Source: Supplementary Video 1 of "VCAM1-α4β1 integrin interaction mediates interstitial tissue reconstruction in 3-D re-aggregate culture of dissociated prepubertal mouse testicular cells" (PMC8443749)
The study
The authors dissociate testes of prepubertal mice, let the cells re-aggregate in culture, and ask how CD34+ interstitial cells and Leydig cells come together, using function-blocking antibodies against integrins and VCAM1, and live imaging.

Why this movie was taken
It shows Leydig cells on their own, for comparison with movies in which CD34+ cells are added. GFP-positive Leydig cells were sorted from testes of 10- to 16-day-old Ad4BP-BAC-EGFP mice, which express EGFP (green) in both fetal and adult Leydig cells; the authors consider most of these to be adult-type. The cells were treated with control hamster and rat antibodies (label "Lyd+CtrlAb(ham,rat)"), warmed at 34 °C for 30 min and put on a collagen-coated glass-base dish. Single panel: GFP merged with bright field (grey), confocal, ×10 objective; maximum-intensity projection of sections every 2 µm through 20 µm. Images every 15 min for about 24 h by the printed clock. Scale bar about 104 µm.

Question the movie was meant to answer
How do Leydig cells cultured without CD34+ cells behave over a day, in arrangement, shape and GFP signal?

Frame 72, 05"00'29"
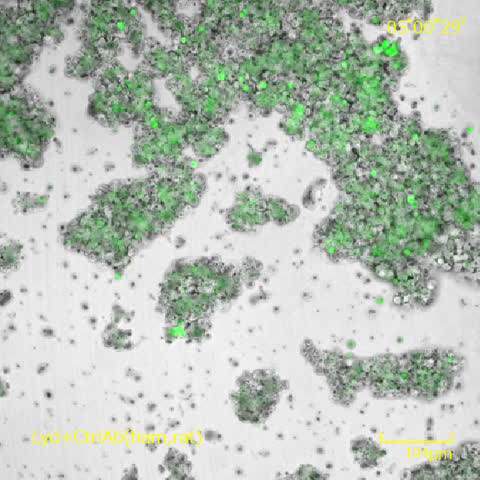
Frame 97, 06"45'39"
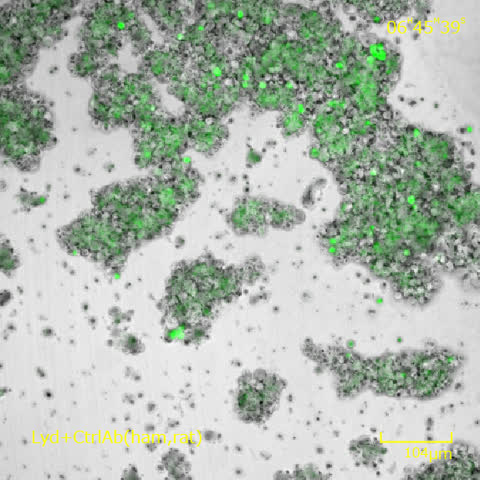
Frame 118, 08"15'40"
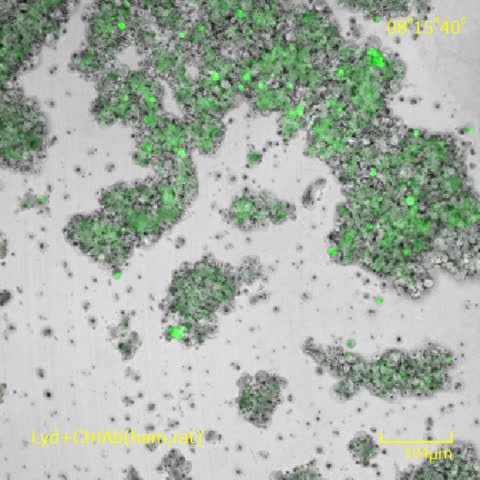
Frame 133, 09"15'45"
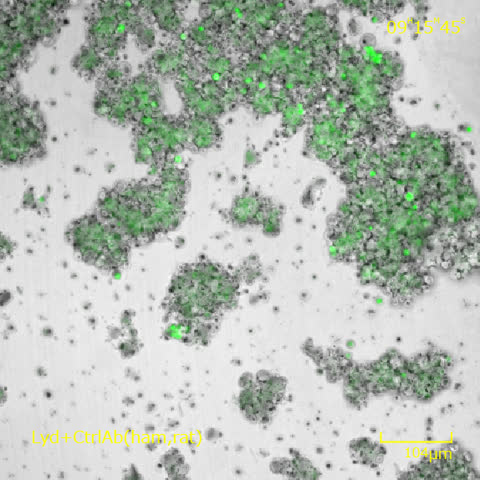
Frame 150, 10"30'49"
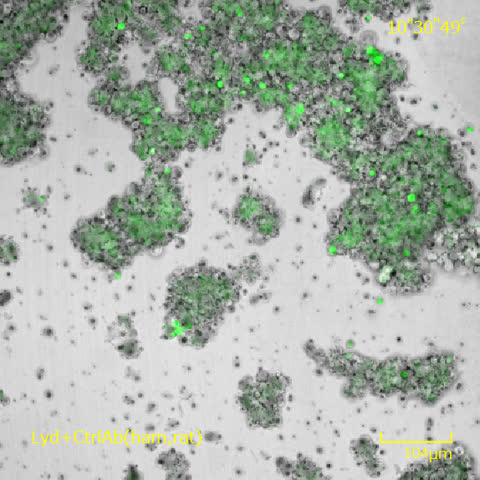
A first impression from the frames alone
Inverted spheroid pattern: the free surface dims and fills with small dark bodies while the interior keeps GFP. Seen: margins gradually change from rounded GFP-positive cells to a granular layer of small, dark, GFP-dim bodies, and a similar layer lines internal holes, while interiors stay GFP-positive. Established: large spheroids limited by diffusion usually lose viability at the centre first. Inference: the opposite pattern here suggests that Leydig cells with neighbours on all sides survive or keep their reporter better than cells at a surface, as in contact-dependent survival or anoikis. Adhesion-based sorting of already damaged cells to the outside is the main alternative.

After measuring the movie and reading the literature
Leydig clumps form dim outer shells without CD34+ cells
In the one movie of mouse Leydig cells cultured alone, clumps lose much of their green label over a day and end as green cores wrapped in, and separated by, dim granular material; whether those cells died in place, faded or were sorted outward cannot be told.

Two tests that would settle the meaning of this rim could not be made. No cell could be followed reliably from core to rim, and nothing in the movie reports viability. What follows is therefore firm on pattern and tentative on cause.

Leydig cells plated alone begin as an irregular sheet of mixed green and dim round cells. By 24 h it has broken into green cores wrapped in grey granular material. In pooled tissue 8-12 px (about 11-17 µm) from an edge, green pixels fall from 41% to 8%, while 30-40 px deep they go from 55% to 59%. Green area and summed green fall in 5 of 5 islands measured, and dim area rises in 4 of 5. This is one field of one movie.

The proposed reading, that neighbours protect Leydig cells, cannot be established. For it: the rim loses 63% of mean green and the core 25%, and the core holds steady after frame 89. Against it: dim seams open deep inside islands and divide green masses, with deep dim area rising from 2.3% to 14.6% by 12 h and then falling to 9.5%. These seams could be clefts open above or below. One of three bright isolated cells kept all its signal, one kept 76% and touched its island, and one was absent after frame 203. Two small islands kept 69% and 34% of their green, three larger ones 32-43%: no size rule, but few islands.

I favour fading plus sorting, at about even odds. Dim cells are already inside at frame 1. After frame 89, green areas shrink in 5 of 5 islands while their brightness is steady or rises in 4 of 5. In Video 2 non-green cells go from mixed to outside, although there CD34+ cells were added. Against a simple version, most loss comes before frame 89 in only 2 of 5 islands, loss continues after frame 174 in 4 of 5, and total dim area depends on threshold. Cells dying one by one at the rim would also fit.

The paper reports rounding, fading and presumed death, and Fig. 4A shows the rim without comment in the passages read. Sorting of less adhesive cells around GFP+ cores is known in stem-cell aggregates (PMC7788919).

What remains is a caution. Outer cells in mixed cultures are marked as CD34+, yet a non-green shell forms here with none added. This does not refute the authors, who added unlabelled CD34+ cells and report them entering. Staining rims for CD34, HSD3B and caspase-3 in both cultures, after removing dead cells before plating, would decide.

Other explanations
(1) Contact-dependent survival or anoikis at the surface, about 0.2. FOR: rim mean falls 63% against 25% in core; core green is stable after frame 89 while the rim falls; dark bodies rise in the rim; of two small islands one (bottom) keeps only 34%. AGAINST: seams deep in projection; one lone bright cell of three stayed fully green, and one bright surface clump stayed bright, but these are unusually bright cells; the other small island keeps the most, 69%, so 2 small islands against 3 larger (32-43%) show no size rule, with N too small to exclude one.
(2) Viable GFP-low or contaminating cells sorting out, about 0.15. FOR: broad GFP range in the sort gate; dim cells at frame 1. AGAINST: the gate excludes GFP-negative cells; post-sort purity is not shown in what I read.
(3) Thickness, focus or bleaching as sole cause, about 0.1. FOR: thin edges and a projection favour thick cores. AGAINST: edges 8-20 px deep were green at frame 1; 1 of 3 bright cells showed no loss, though another lost 24%.
Remaining 0.05: other.

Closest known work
PMC8443749 (source, opened): nearest. Same movie; reports fading and presumed death, and sorting with CD34+ cells outside. Left as new: the measured LC-only rim and seams, and the caution they give for naming rim cells in mixed cultures.
PMC7788919 (opened, passages): ES aggregates in which less adhesive E-cadherin-null cells first surround GFP+ cores; the pattern can later reverse. Similar geometry; differs in cell type and in a defined adhesion difference.
PMC9455925 (opened, passages): same group's review; LCs inside, CD34+ outside; Sertoli cells segregate from dark cells. No LC-only rim in those passages.
PMC8461962 (opened, passages): human gonad organoids, few caspase-3+ cells; no rim in those passages.
PMC4448751 (not opened, abstract only): neuron core and precursor shell, differential adhesion.
Seven searches (27-29, 32-34, 37) returned no evident Leydig-only spheroid with a dim or dead shell.

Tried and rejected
Optical-flow backtracking of rim pixels: on 31 bright spots it did worse than assuming no movement at 16 steps (58 against 68) and 24 steps (46 against 71), slightly better only at 8 (78 against 73). Its results are not used for or against. Radial profiles in mixed movies: pattern present but confounded by unlabelled CD34+ cells, and Video 3 starts at 17.5 h. Rim texture scale: no clear change. Conservation of dim area: depends on threshold and rises midway, so withdrawn as evidence. 'Loss is mostly early': true in 2 of 5 islands only, so withdrawn.

